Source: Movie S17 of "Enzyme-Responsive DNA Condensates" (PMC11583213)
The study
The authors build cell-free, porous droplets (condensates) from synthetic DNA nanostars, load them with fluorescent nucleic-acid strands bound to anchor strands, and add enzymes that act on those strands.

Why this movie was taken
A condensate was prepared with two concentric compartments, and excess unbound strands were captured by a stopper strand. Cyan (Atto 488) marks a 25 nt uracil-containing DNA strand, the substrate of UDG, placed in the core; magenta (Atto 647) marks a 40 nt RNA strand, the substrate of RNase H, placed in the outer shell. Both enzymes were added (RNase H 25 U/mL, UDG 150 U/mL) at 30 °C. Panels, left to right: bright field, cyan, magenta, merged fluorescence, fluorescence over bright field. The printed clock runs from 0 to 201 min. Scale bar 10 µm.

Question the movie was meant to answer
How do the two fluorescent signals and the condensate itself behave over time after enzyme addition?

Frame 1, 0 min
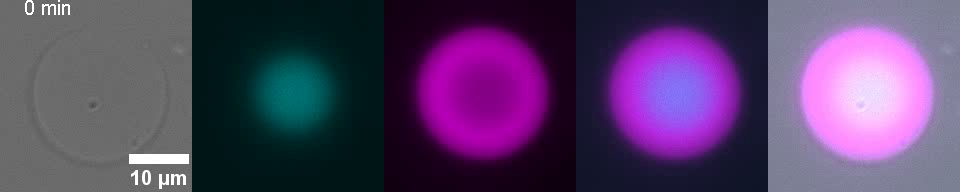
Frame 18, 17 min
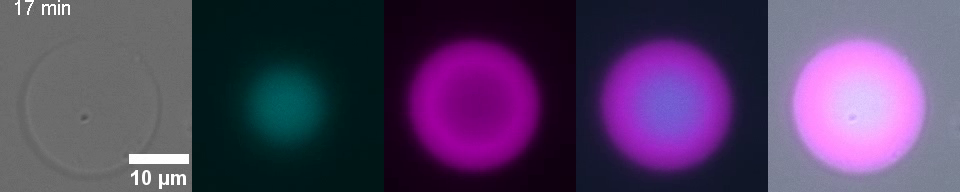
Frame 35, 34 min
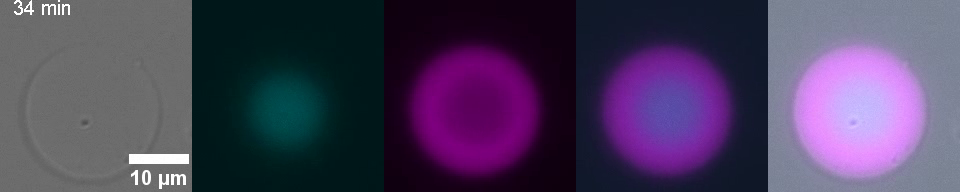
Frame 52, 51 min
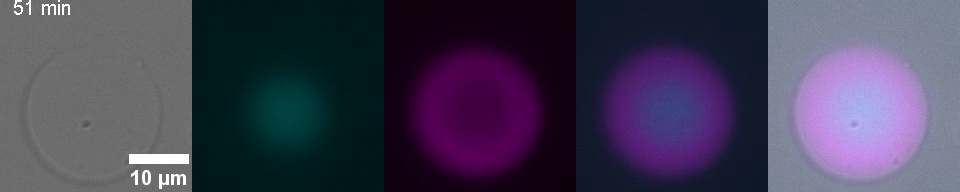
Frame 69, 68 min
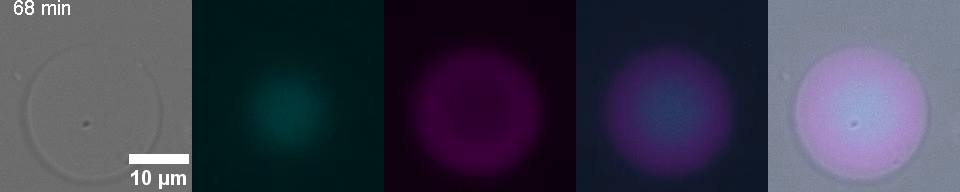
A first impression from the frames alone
RNA release starts late and accelerates, while uracil-DNA release starts at once. Frames and notes: shell RNA holds level for about 3 min, then its fractional loss climbs to about 3% per min by 50 min. The deeper uracil-DNA core fades from the first minutes at about 1.6% per min. Knowledge: photobleaching under constant exposure should not accelerate, and RNase H can cut one hybrid at several places. Inference: a 40 nt RNA may need several cuts before its labelled piece unpairs, so the lag would count hidden cuts. Other possibilities are slow RNase H build-up in the network, temperature settling, or self-quenching of a densely packed dye that masks early loss.

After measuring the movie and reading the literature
RNA shell fades late; DNA core fades immediately
In one synthetic DNA droplet given two enzymes, the RNA in the outer shell hardly fades for about five minutes and then fades faster, while the DNA in the core fades steadily from the start; this delay was measured in 1 of 1 droplet with both enzymes, was not seen in two other RNase H movies measured, and its cause is untested.

First, the limits. The lag was measured in 1 of 1 droplet with both enzymes, and in 0 of 2 other RNase H movies measured. No available movie varies enzyme dose, RNA length, dye position or dye density for this patterned RNA, so the cause is untested.

The droplet holds an RNA shell, cut by RNase H, and a uracil-DNA core, released by UDG. In it the observation holds. Shell RNA loses 0.22±0.04% of its starting signal per minute over 0-4 min, while the core loses 1.08±0.11%. The shell's fractional loss then rises to about 3% per minute by 50-60 min; the core follows a simple exponential. Both reach half at about 45 min. The shoulder survives changes of background and display exponent and appears equally at rim, shell and over the core. A small shared step at frames 6-7 adds a little to the early rise.

"Accelerates" needs care. Between 10 and 50 min the absolute loss is nearly constant, 1.0-1.4% of the starting signal per minute, as expected of a saturated enzyme. The part needing another cause is mainly the slow first 5-10 min.

This droplet is not typical. Movies S13 and S2 lose RNA from their first frames, though both may start after some loss. The paper's mean of 91 droplets is convex with wide spread. Three mapped droplets lose RNA in about 120, 60 and 20 min, and in the fastest the cyan barely changes. I infer uneven enzyme supply or activity.

A saturable enzyme that builds up fits well, but its ramp time is poorly determined, cyan shows little lag, and bulk data suggest that RNase H loses activity. Strong self-quenching fits the shell better; multi-step cutting fits worse than both. Bulk 40 nt RNA shows no visible lag, against hidden cuts. But that test used Anchor 1, matched over 40 nt; the patterned RNA, as listed, matches Anchor 2 continuously over 29 nt, and RNase H can be distributive. Multiple cuts are possible, not shown.

The source maps this droplet (Fig. S13c-i) and attributes the time-scale difference to enzyme mechanism. Delays set by these enzymes are known in solution (PMC9634797). What remains new is one droplet's curve shape. A decisive test would record from before enzyme addition in many droplets, with labelled RNase H, lower dye fraction, and the dye moved along the RNA.

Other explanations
1. Self-quenching or another dye nonlinearity of dense Atto 647 hiding early loss (about 30%). For: best fit in shell (rms 0.56) and rim (0.38). Against: needs about sevenfold initial quenching; ramp plus saturation fits better over the core (0.38 v 0.57); S13, same dye, has no shoulder, though it starts late. Lifetime or dye-dilution test cannot be run on these data.

2. Several hidden cuts per RNA, the reader's idea (about 20%). For: a free gamma fit gives about 2.6 steps; E. coli RNase H can be distributive on blunt or 5'-overhang hybrids; the paper loads a 14 nt RNA that stays bound, so one mid-strand cut need not free the dye. Against: fits worse than the two leading models (rms 1.48 shell, 0.87 rim); bulk 40 nt curves rise at once by eye, even at 50 U/mL (Fig. S9a); S13 fractional loss falls from 24 to 5 %/min. Caveats: bulk assay and S2 use Anchor 1, matched 40/40; the listed patterned RNA matches Anchor 2 continuously over only its first 29 nt, leaving a largely mismatched 3' dye tail, unless the table is wrong. S13 starts with about half the shell ratio gone by comparison of Fig. 4c panels. Length, dose and dye-position tests for this substrate cannot be run.

3. Competition from stopper:RNA hybrids in solution (about 5%). Against: S13 has stopper too and is fast.

4. Warming, focus or lamp drift (about 5%). Against: cyan has little lag and geometry is stable. For: the shared frame 6-7 step.

5. Photobleaching: rejected as the main cause, because no-enzyme signals stay. In UDG-only droplets RNA dips only from about 6.2 to 5.5 (Fig. 4c-ii).

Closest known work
Nearest: PMC11583213 (source, opened): the same droplet is mapped in Fig. S13c-i, and the time-scale difference is mentioned. Left as new: only the description of the lag and the near-constant loss in this one droplet.

PMC9634797 (passages opened): RNase H and UDG remove blocker strands to set tunable, kinetically modelled delays in strand displacement. Same enzymes and delay by strand removal; free solution, and the delay is in a downstream reaction.

PMC8886854 (passages opened): E. coli RNase H is distributive on blunt or 5'-overhang hybrids and processive with a 3' DNA overhang. Supports several cuts being possible; no condensates.

PMC11594918 (search opening only): RNase H1 kinetics on R-loops; no condensate.

PMC13439265 (search opening only): DNA nanostar gels degraded by restriction enzymes; different enzyme and readout.

No result in five searches described a lag of RNase H release in DNA condensates; that search is limited.

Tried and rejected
Display saturation, background choice, focus and drift, repeated frames and photobleaching were tested and do not explain the lag. Single exponential, fixed 2-hit and 3-hit, saturation alone and first-order loss with a ramp all fit the shell worse than the two leading models. An inward front was looked for and not seen. Smoothed rates at the first frame were discarded (filter bias); one-sided linear fits were used. S10 box intensities were discarded because the droplet drifts out of the box. Not done: fits to digitised Fig. S13c maps; loading movies as a self-quenching test; any dose, length or dye-position test of the lag.

